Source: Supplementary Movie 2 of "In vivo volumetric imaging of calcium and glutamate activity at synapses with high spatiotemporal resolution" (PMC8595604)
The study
The authors develop adaptive optics (AO), which measures and corrects optical distortion caused by the sample, for two-photon imaging of neurons and synapses in living brains. They use a conventional Gaussian focus (one thin optical section) and an axially elongated Bessel focus (a whole volume).

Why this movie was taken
It is the single-section Gaussian recording, made alongside a Bessel one. Primary visual cortex neurons of an awake, head-fixed wild-type mouse sparsely express the calcium sensor GCaMP7s (greyscale, brighter when calcium rises), imaged through a cranial window 350 µm below the brain surface. Left panel: without AO; right panel: with AO, same field. Dendrites and dendritic spines are filmed. The mouse sees full-field gratings drifting in 12 directions (30° steps); the movie shows averages of ten trials. Each stimulus was 2 s blank, 4 s grating, 2 s blank, acquired at 3.3 Hz; no clock is printed. The plain or striped square at each panel's top right presumably marks blank or grating. Scale bar 10 µm.

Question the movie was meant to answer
How does fluorescence in these structures behave during the visual stimuli, and does the recording differ without and with AO?

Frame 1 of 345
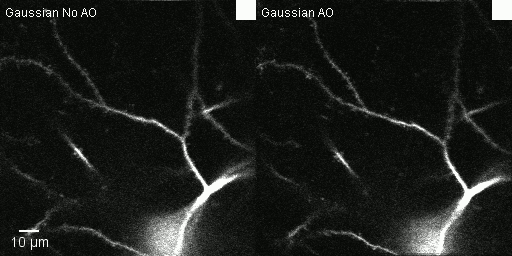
The system is a set of dendrites in the mouse's primary visual cortex, the input branches on which neurons collect and combine synaptic signals. A thick dendrite forks into progressively thinner branches, some bearing small bumps that are probably spines, the usual sites of excitatory synapses. The diffuse glow beside the thick dendrite is probably a cell body lying mostly out of focus, and the short isolated segment is a dendrite crossing this thin optical section obliquely.

In such neurons, glutamate opens spine receptors and calcium enters through NMDA receptors and voltage-gated channels; back-propagating action potentials can also raise calcium throughout the arbor. GCaMP7s reports both, so a lone bright spine would suggest local synaptic input, whereas a whole branch brightening together would suggest spiking or a dendritic event. The drifting gratings will test which directions drive each structure.

The plain square suggests the blank period, so the dendrites are probably near resting calcium, although one frame cannot establish a baseline. The thick dendrite's brightness may simply reflect more indicator in a larger volume, rather than activity. Both panels show the same arbor, with somewhat crisper fine branches under AO, which should help separate spine signals from those of their parent dendrite.

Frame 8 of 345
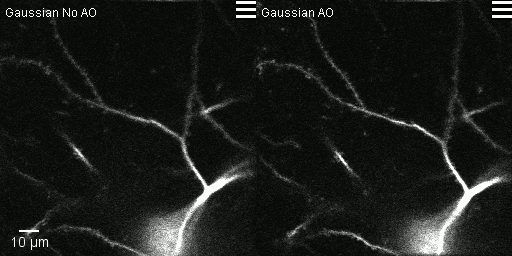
The dendrites stay near their pre-stimulus calcium level through the blank, and the first grating has only just appeared. The square turns striped after seven plain frames, which supports reading it as the stimulus marker, but those frames hold only three distinct images, each repeated two or three times. Three images last about 1 s at 3.3 Hz, so the movie either shows part of the 2 s blank or has been binned in time. No branch, spine or the probable cell body brightens clearly. Without AO the arbor dims by roughly a tenth, but the AO recording shows no matching decline, so I would not call it a calcium change.

The absence of a response here does not mean these neurons ignore this direction. Most widely used GCaMPs take on the order of 0.1 s to reach half their rise after a spike (PMC10060165), so one image at onset may catch little of a response. The stretch serves as a short baseline, only three images deep.

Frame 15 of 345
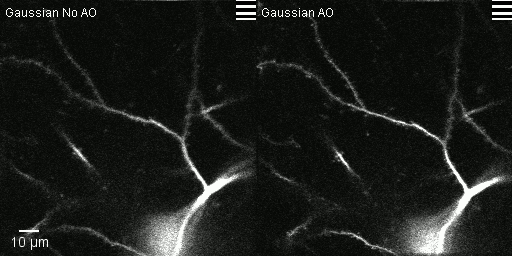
The arbor shows a weak, brief calcium rise to the first grating in the AO recording, and no sustained one. The long branch, its offshoot, the isolated segment and the lower fine dendrite brighten together in the second and third images after onset, to about 20% above the blank, and are almost back by the current frame. Because unconnected-looking segments share the change, random flicker explains it poorly.

The recording without AO shows no matching rise above its blank, so the event may be a spontaneous or arousal-linked fluctuation, or a small tissue shift, as easily as a visual response. If it is visual, this direction drives the neuron weakly, as expected for direction- or orientation-selective cells in mouse visual cortex. Subthreshold input could arrive without enough calcium entry to detect, and averaging ten trials would dilute a spine that responds only occasionally. The thick dendrite is displayed near white, so a modest rise there could be hidden.

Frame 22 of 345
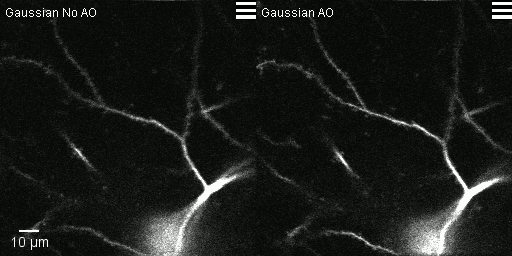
The small AO rise has gone, and the dendrites keep dimming as the first grating's stripes continue. The long branch, isolated segment and lower fine dendrite fall together to slightly below their blank level, then recover a little at the current frame. GCaMP7s signal builds up during repeated spiking, so a strongly driven arbor should be brighter by now; the fall therefore supports weak or absent drive by this direction, although sparse spikes or subthreshold input could go undetected.

Without AO, the arbor also dims over these images, more weakly. Decay after the brief rise could contribute with AO, but falling below the blank level means that the baseline itself is moving, through a change in brain state, residual calcium in the blank, or a slight focus shift in this thin section. No spine brightens apart from its parent branch, so there is no evidence of isolated synaptic input.

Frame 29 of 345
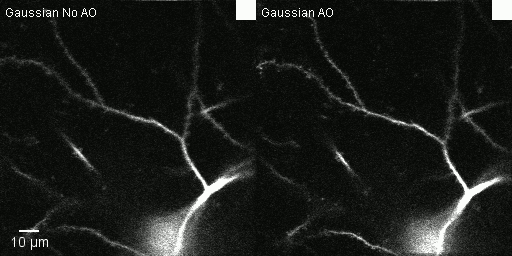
The dendrites still show no sustained calcium rise as the first grating ends. With AO, the whole arbor is dimmest in the last two striped images, about a quarter below its starting blank, while without AO it recovers over the same images. A fall below the blank, unmatched in the other recording, points to a drifting baseline from brain state, residual calcium or focus rather than visual suppression. No spine clearly brightens independently of its parent dendrite.

The stripes last nine distinct images against three plain ones. If the images are evenly spaced across an 8 s trial, that fits 2 s of blank followed by 4 s of grating plus the 2 s trailing blank, so the marker probably stays striped after the grating stops; the movie cannot confirm this. The current plain frame belongs to the next direction. Since directions were shown in pseudorandom order and trial averages were joined afterwards, the partial recovery with AO is probably a join between clips, and not an off response.

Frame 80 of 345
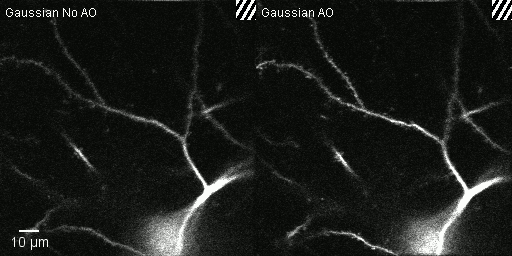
The dendrites respond to both the second and the third directions with arbor-wide calcium rises. With AO, the long branch, its offshoot, the isolated segment and the lower fine dendrite climb to about 40% above the blank by the third or fourth striped image of the second direction, then fade. In the third, they peak about 50% above the blank in the fourth striped image and have mostly faded by the current frame. Without AO, the same directions give rises of about 20% and 40%, peaking in the second striped image. Spines rise with their shafts, so spiking or a dendritic event fits better than lone synaptic input.

The companion Bessel volume shows these segments converging towards one bright cell body, so one neuron's spikes could drive them all.

Two small beads about 3 µm apart, on a faint process near the cell body, follow a different course: they brighten two- to threefold late in the second direction's stripes, after the arbor has begun to fade. They are probably boutons or spines of another process, with their own drive.

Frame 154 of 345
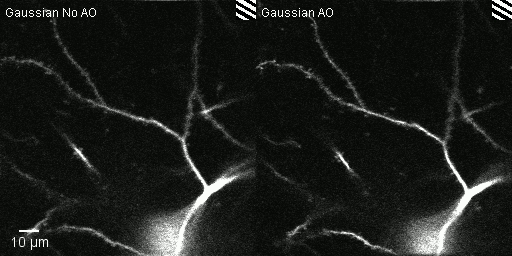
The dendrites show two strong calcium rises with AO, to the fourth and fifth directions. In the fourth, the arbor builds gradually to about 50% above the blank by the fifth striped image and stays raised to the end of the stripes. In the fifth, it jumps in the second striped image, peaks about 55% above the blank in the third, and fades to the blank level while the stripes remain. The isolated segment and lower fine dendrite follow the long branch, and nearby spines brighten with their shafts.

Repeated spiking that back-propagates into the arbor is the likeliest source, with calcium entering through voltage-gated channels. A gradual build-up in one direction and a sharp onset in the other would fit different firing patterns.

Without AO, the fourth direction gives no rise above its blank and the fifth only a small, later one. Blur can dilute a signal but should not remove one response while sparing others, so different brain states in separate recordings probably contribute. The sixth grating has just begun, and the arbor is brightening in both recordings.

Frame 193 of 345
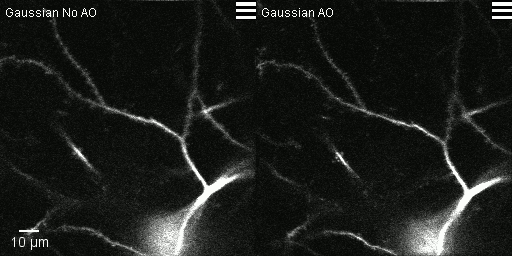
The dendrites respond to the sixth direction in both recordings, the best-matched arbor-wide rise so far. With AO, the arbor climbs to about 75% above its blank by the fourth striped image and is still half as bright again at the last. Without AO, it peaks about 70% above the blank one image earlier and declines slowly. Two recordings giving a large, sustained rise to one stimulus strongly favour visually driven spiking. The drop at the following blank is a join to another trial-averaged clip, and so does not measure calcium decay.

The seventh direction evokes much less with AO, a brief rise of about 15% that has gone by the current frame; without AO it gives about 25%. If directions advance by 30°, it shares its orientation with the first grating, also weak with AO, which makes orientation selectivity plausible.

The two beads near the cell body roughly double while the arbor fades in the AO seventh direction, and brighten slightly without AO. With their earlier event in the second direction, this suggests a process with its own tuning rather than focus drift, since in-plane position and dendrite width hold steady.

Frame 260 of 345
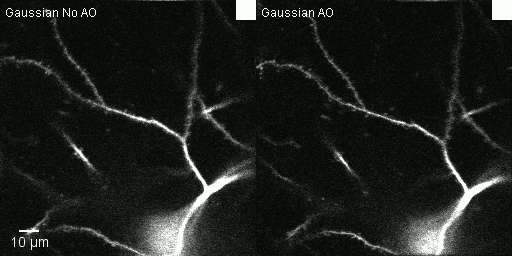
The dendrites respond to the ninth direction with the largest arbor-wide calcium rise so far with AO. The long branch, its offshoot, the isolated segment and the lower fine dendrite start dim, brighten in the first striped image, nearly double by the third and fade over the remaining stripes. Spines brighten with their shafts, so back-propagating spikes remain likelier than isolated synaptic input. Without AO, a smaller rise of about 30% peaks one image later.

A rise in the first striped image need not be non-visual: GCaMPs respond within a fraction of a second, and each image may average several tenths. Arousal could still contribute.

The eighth direction splits the recordings. With AO, the arbor stays close to its blank level, yet without AO it rises by about 65% in the second striped image. A real absence of tuning cannot explain both, so trial-to-trial brain state probably shapes even ten-trial averages.

Without AO, the dendrites jump by about three quarters at the current blank. This is where a new clip begins, so it is probably leftover activity before that stimulus, not an off response to the ninth.

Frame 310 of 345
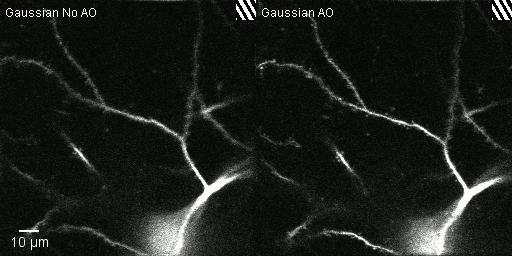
The dendrites respond to the tenth and eleventh directions with clear arbor-wide calcium rises. With AO, the tenth starts from a steady blank, jumps in the second striped image, holds a plateau about 55% above the blank for several images, then fades before the stripes end. The eleventh jumps in the second striped image, peaks about 80% above the blank in the third, and has lost two thirds of that rise by the current frame. Spines beside the isolated segment brighten with their shaft, so back-propagating spikes still fit best.

At 30° steps these gratings move opposite to the fourth and fifth, which also drove the arbor with AO. The repeat suggests tuning to orientation more than to one direction, though so many effective directions imply broad tuning or an added arousal effect.

Without AO, the tenth begins high in its blank, falls until the stripes appear, then rises again by about 45%, so the earlier activity masks the response. The eleventh-direction rise is smaller, under 30%, and several images later, which blur alone would not cause.

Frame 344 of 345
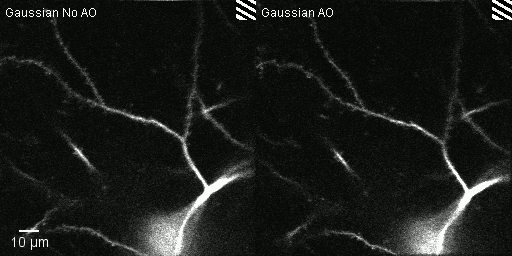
The dendrites respond only modestly to the twelfth direction. With AO, the arbor is steady in the blank, barely changes in the first striped image, and then rises to about 25% above the blank for three images. It falls steadily while the stripes remain and ends about a fifth below where it started. The rise follows marker onset, so it may be visual, but it is small beside those of neighbouring directions. The sixth direction, of the same orientation at 30° steps, drove the arbor far more strongly, so direction preference, or a different brain state in those trials, would have to explain the difference.

Before this, the arbor gains a second, smaller peak late in the eleventh direction. If the stripes outlast the 4 s grating, this could be activity after the stimulus; renewed spiking during the grating is equally possible. The drop to the next blank is a join between clips.

Without AO, the twelfth direction evokes no clear rise: the branches fluctuate around an already bright blank. With repeated measures disagreeing this much, one pair of recordings cannot establish the arbor's tuning.

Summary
The dendrites of a V1 neuron collect synaptic input at spines, and GCaMP7s reports calcium entering through NMDA receptors and voltage-gated channels. With AO, arbor-wide rises follow most gratings: strong in the third to sixth and ninth to eleventh directions (peaks 50–100% above the blank), moderate in the second and twelfth (about 40% and 25%), weak in the first, seventh and eighth. Averaged over directions, the arbor is flat through the blank and first striped image, peaks about 40% higher in the fourth striped image, then fades while the stripes remain. Without AO the mean rise is about 15%.

Branches and spines on them usually rise together, so repeated back-propagating spikes are the likeliest source. In-plane shifts stay under half a pixel and dendrite widths hold steady, so movement is a weak explanation, though small axial shifts are not excluded. Each direction has only 12 distinct images, 3 plain and 9 striped, each repeated two or three times in the file. File frames therefore cannot be converted to seconds at 3.3 Hz, and the stripes may include the trailing blank. Steps at the blanks are joins between trial-averaged clips.

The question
Fluorescence rises after marker onset more than chance alignment would give in both recordings, most clearly with AO (frames 125–142, 238–257, 269–286). In the kymograph, the fine process brightens abruptly near frames 125, 238, 269 and 301, one to three images into the fifth, ninth, tenth and eleventh stripes.

The recordings differ. With AO, the long branch is narrower (about 1.7 against 2.2 µm) and its peak display brightness about 1.6 times higher, and responses are larger on average. AO does not enlarge every response: the sixth direction is matched in both, and the eighth appears only without AO. The direction-by-direction amplitudes are essentially uncorrelated between the two, which blur alone cannot explain. Thick dendrites are near white, so their responses may be hidden.

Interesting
First, tuning is not settled. With AO, the fourth and tenth, and the fifth and eleventh, match as opposite pairs, but the third and ninth, and the sixth and twelfth, differ greatly. The AO response sizes agree moderately with the companion Bessel AO movie (correlation about 0.5 over 12 directions), but the recordings without AO do not agree with each other. Broad orientation tuning overlaid by brain state is plausible, with low confidence; behavioural state is known to modulate mouse V1 (PMC6562203). The order was already pseudorandom, so single trials with pupil and running records would be the test.

Second, two beads about 3 µm apart near the cell body brighten in the second and seventh directions with AO, independently of the arbor, with a fainter counterpart without AO. They are probably boutons or spines of another process with different tuning; confidence is moderate. They show that the recording can reveal local activity. Tracing that process in a z-stack would identify it.

Third, segments that look separate here brighten together. The Bessel volume shows the dendrites converging towards one bright cell body, so shared spikes of one neuron are a good explanation; confidence is moderate. Subtracting shaft signals, or hyperpolarising the neuron below spike threshold (as in PMC3521157), could reveal independent spine input.

